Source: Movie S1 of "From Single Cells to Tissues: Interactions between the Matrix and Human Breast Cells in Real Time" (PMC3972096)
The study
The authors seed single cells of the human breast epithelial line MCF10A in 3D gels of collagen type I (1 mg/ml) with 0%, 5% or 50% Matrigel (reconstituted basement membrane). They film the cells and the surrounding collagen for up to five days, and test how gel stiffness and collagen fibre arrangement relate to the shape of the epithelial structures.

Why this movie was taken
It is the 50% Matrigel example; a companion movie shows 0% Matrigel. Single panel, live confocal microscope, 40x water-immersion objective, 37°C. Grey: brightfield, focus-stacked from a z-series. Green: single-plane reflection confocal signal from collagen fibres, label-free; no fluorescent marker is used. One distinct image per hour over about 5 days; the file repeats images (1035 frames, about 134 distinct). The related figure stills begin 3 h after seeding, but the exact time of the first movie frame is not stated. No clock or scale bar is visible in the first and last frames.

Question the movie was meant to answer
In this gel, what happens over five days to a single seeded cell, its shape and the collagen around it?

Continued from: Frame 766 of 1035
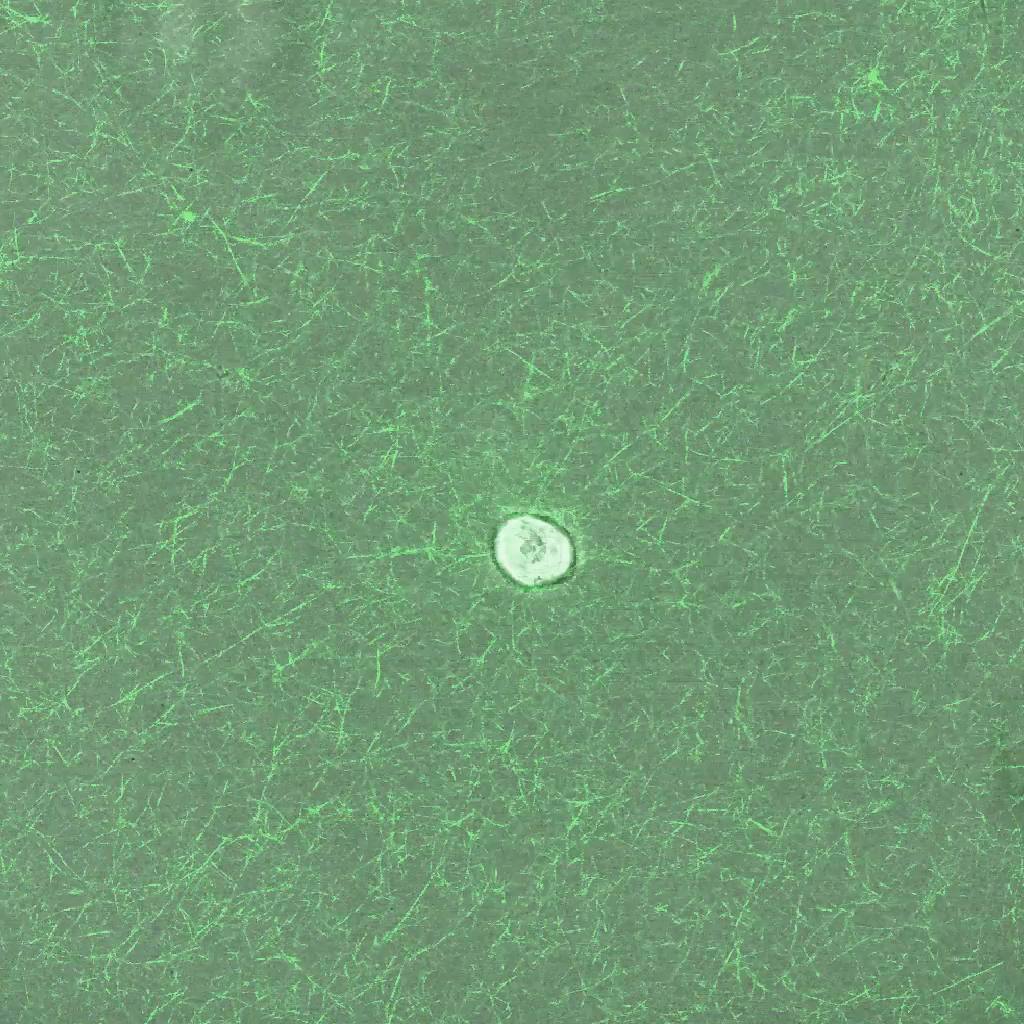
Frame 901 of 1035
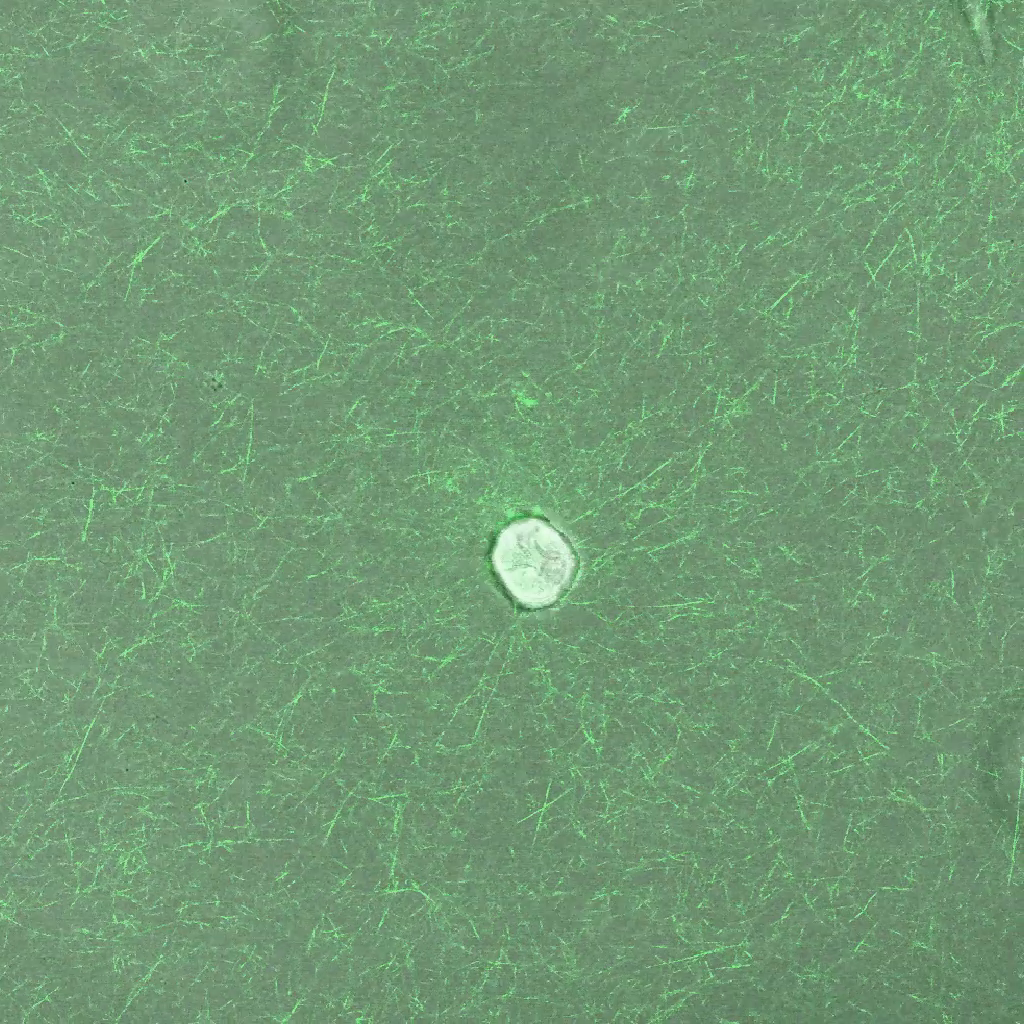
By image 61 (60–106 h) the structure has probably grown into a small, compact cluster. The strongest hint came at image 52, when a notch set off a rounded lobe at its lower end, like a daughter bulging from the mass; the lobe was gone one image later, and a similar shoulder appeared on one flank at image 60. Cells dividing and then compacting through E-cadherin would fit, although a transient bulge of one cell, or focus, could also do it. The structure is now about a third wider across the oval's former short axis, with little change along the long one, giving a rounded, slightly angular outline. Most of the widening appeared by image 55, so the earlier one-axis growth did not become elongation. Curved dark lines divide the interior, but no complete cell boundary or cleared lumen is resolved.

Collagen strands converge on one flank and fan out below, some reaching more than two diameters. They reappeared with a depth change at images 54 to 55, then recurred beside matching distant fibres, without clear inward movement. Small reflective tufts on the upper rim since about image 58 are probably gathered collagen. No invasive protrusion or branch forms. In other work, MCF10A cells in mixed Matrigel and collagen I make both spheroids and branches [PMC4493126].

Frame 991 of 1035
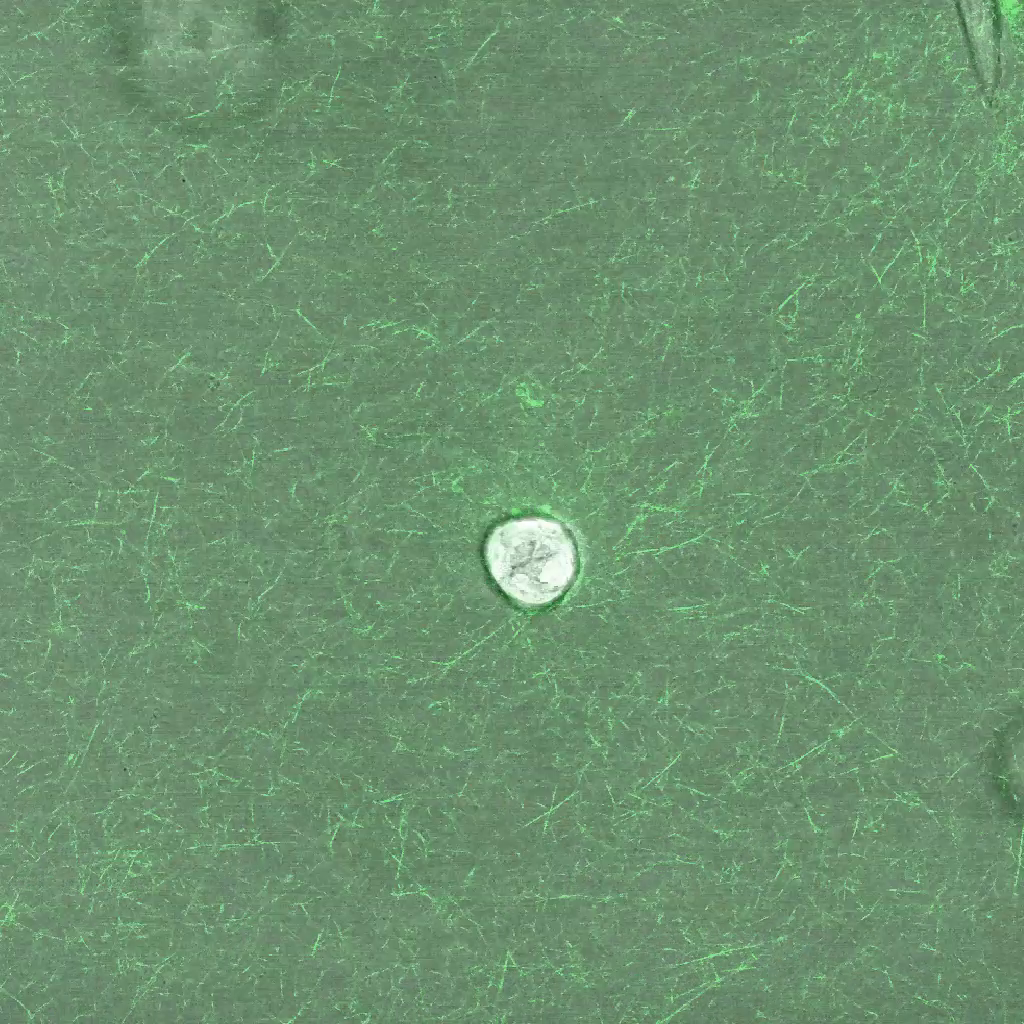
By image 67 (66–116 h) the structure is still a compact body held in its collagen network, and the case for a small cluster is stronger. Apart from shape fluctuations, including a narrower oval at image 62, it has enlarged almost steadily and is now about 6–12% wider on average than at image 61. Fibres near it have moved outward by about 1–2% of its diameter over the same images, fading with distance, as expected if the growing body pushes on the matrix more than it pulls. Dark lines have crossed the interior in every image, and now branch from the centre between pale lobes. E-cadherin-linked daughters meeting centrally would fit, and rearranging or rotating cells could explain the changing pattern, but focus-stacking also alters it. No division, complete cell boundary or lumen is resolved.

A long strand now runs obliquely to the lower face, and the upper tufts persist, so the anchorage looks lasting even though depth shifts change which fibres are visible. A pointed outline at the upper field edge has lengthened since image 61, probably a neighbouring structure extending, but most of it lies out of view. The founder's own structure sends out no branch.

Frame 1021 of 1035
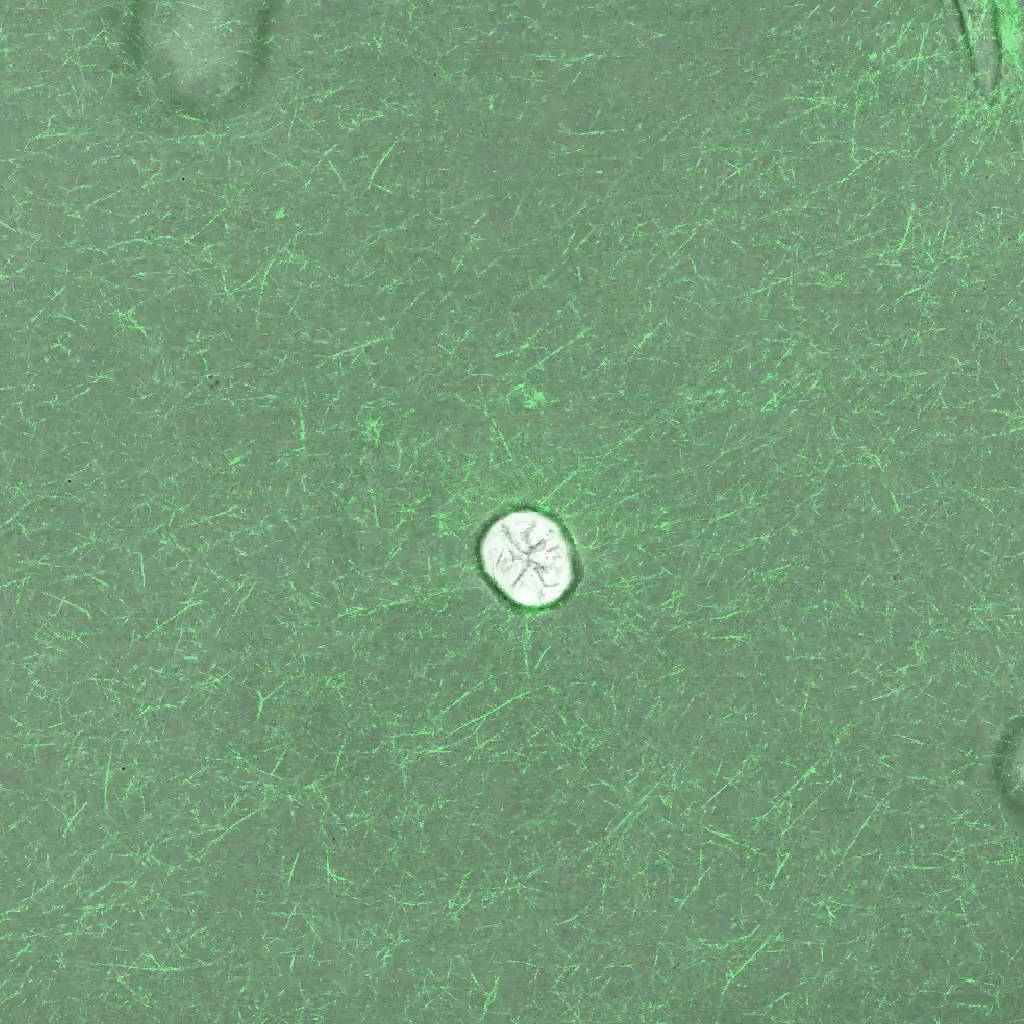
At image 69, the last of the movie (68–120 h), the structure looks more like a small cluster than at any earlier point. Dark lines that were branching centrally at image 68 now reach outward like spokes, separating several wedge-like pale sectors. E-cadherin-linked daughters meeting near the centre would produce such a rosette, and in other work early acini arrange cells this way before a lumen clears. The lines still stop short of the edge in places, so cells cannot be counted, and focus-stacking may sharpen or hide them. No lumen or division is visible. The smooth, slightly oval outline is the largest so far, a few per cent wider than at image 67, so growth has not stopped.

Straight collagen strands now leave the upper rim, where one tuft remains at the base of the clearest strand, and the lower face. The wider mesh changed too, so a new depth probably reveals these attachments, extending the evidence for anchorage around much of the surface. The pointed neighbour has not lengthened further, whereas a broader, blurred one reaches farther into view, through growth, movement or focus. The founder's structure remains unbranched.

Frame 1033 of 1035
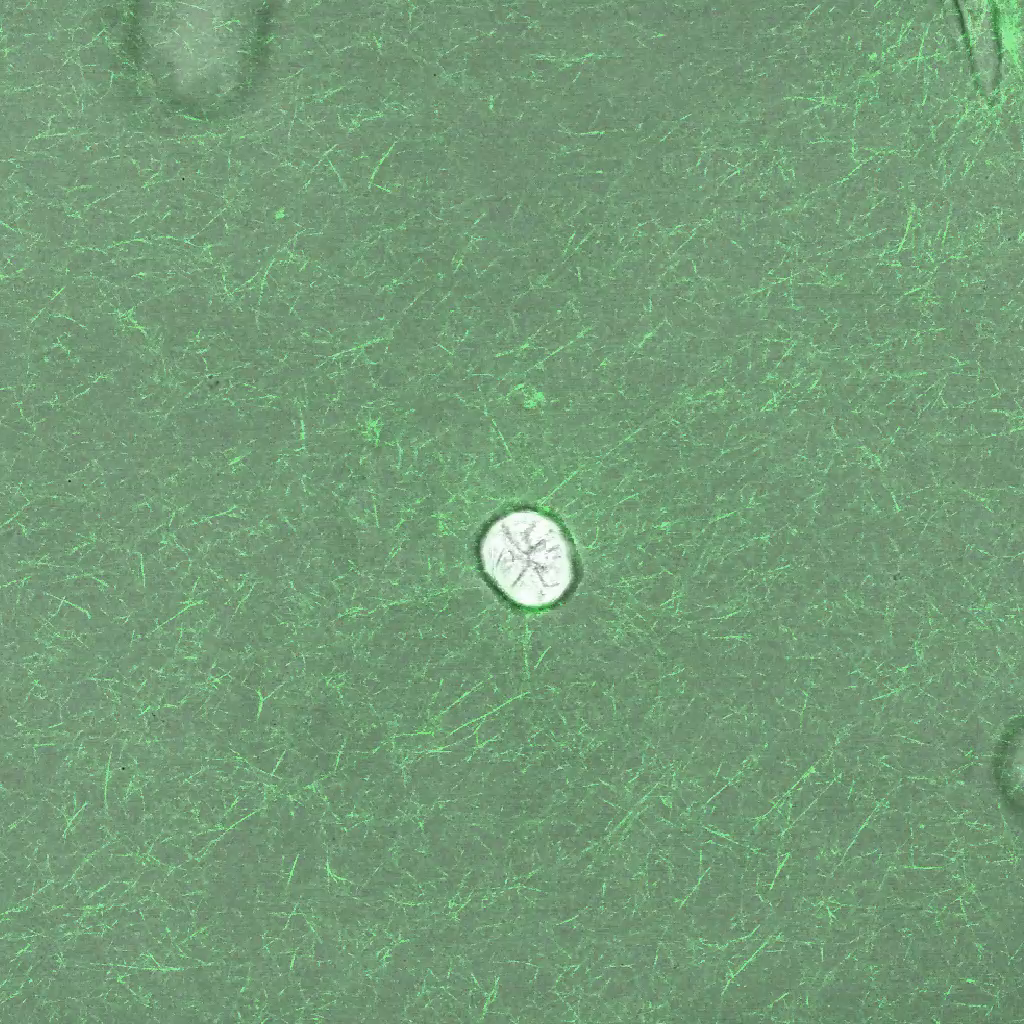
The system shows no change here. The interior lines, the outline, the collagen strands and the neighbours all match the previous view in fine detail, because this is the same image repeated. The spoke-like pattern therefore gains no support as a lasting arrangement of daughters, and the unchanged strands say nothing new about tension.

The movie thus ends with the founder's structure compact, slightly oval, unbranched and still anchored close to where it began. It is probably a small E-cadherin-linked cluster, although no division, complete cell boundary or lumen was ever resolved. Collagen moved toward the cell in the first 15 or so images and became radially organised over the same period, most likely through integrin-linked actomyosin pulling. The star then lasted, with small outward movements as the structure grew, while the distant mesh stayed mixed in orientation. Many-sided attachment without a dominant pulling axis could help keep the structure rounded in this Matrigel-rich gel, but this movie alone cannot show that Matrigel or the fibre arrangement caused that shape.

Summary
A single MCF10A cell grew into a compact, rounded structure after pulling the surrounding collagen toward itself. It began round in a randomly oriented mesh. Between about images 4 and 15 of 69, fibres one to three cell diameters away moved inward on all sides, by about 8% of a cell diameter by image 10, fading with distance. Radial fibres became clear over the same period. Integrin-linked actomyosin traction is the likely cause. Net inward movement then stopped and partly reversed, yet the star persisted: a forked strand below the cell was recognisable at images 21 and 38. Most exchanges between flank and lower fibres were depth changes.

Growth was nearly continuous: diameter rose about a third to a half by image 21, roughly doubled by image 51 and reached about 2 to 2.5 times by the end. If roughly spherical, volume rose about 8- to 16-fold, so a multicellular cluster, probably joined by E-cadherin, is much likelier than one enlarged cell. A cleft at image 22 and a notched lobe at image 52 were brief hints of daughters, and internal dark lines formed spokes in the last image. No division, complete cell boundary or lumen was resolved, and no branch formed.

Timing is uncertain. At the stated one image per hour, 69 images cover 68 hours; if they span five days, images are nearly two hours apart.

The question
The movie answers this partly. Shape is clear: the founder becomes a larger, smooth, slightly oval, unbranched structure near its starting place (frames 1, 301, 556, 766 and 1033). Collagen reorganisation is clear: fibres are disordered at frame 1, move inward between depth-matched images before about frame 225, are radial at frame 166, and persist in a recognisable strand at frames 301 and 556, while distant fibres stay mixed. Traction is measured as inward displacement, but myosin's role is inferred. Multicellularity is likely from growth, the lobe at frame 767 and the spokes at frames 1021–1033, but division was not seen. The companion 0% Matrigel example shows a cell that elongates early and later branches. One example per gel cannot show that Matrigel, stiffness or fibre arrangement caused the rounded shape.

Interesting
1. The founder first pulls collagen in, then the inward movement stops and fibres shift slightly outward, again late as the body enlarges, while alignment remains. This could mean early contraction leaves permanent collagen remodelling and growth then pushes back, or that tension partly relaxes. The early inward phase is fairly certain, the mechanism is not. Inhibit myosin with blebbistatin early and late, or cut a strand by laser, while recording full collagen z-stacks: recoil would indicate remaining tension.

2. The late spokes could be daughters meeting centrally, an early acinar rosette before lumen clearing. I am moderately confident, since the full pattern is seen at only one time point, with branching lines just before it. Label nuclei, membranes and E-cadherin, and image in 3D for longer; GM130 and laminin-332 staining would test polarity.

3. At the end, a strand leaves the upper rim roughly toward a neighbour in the field corner, where collagen looks dense. Structures might communicate mechanically through aligned collagen, but confidence is low: the strand is not traced to the neighbour. Image both structures in 3D, then ablate the intervening collagen or relax one structure locally and measure the other's response.

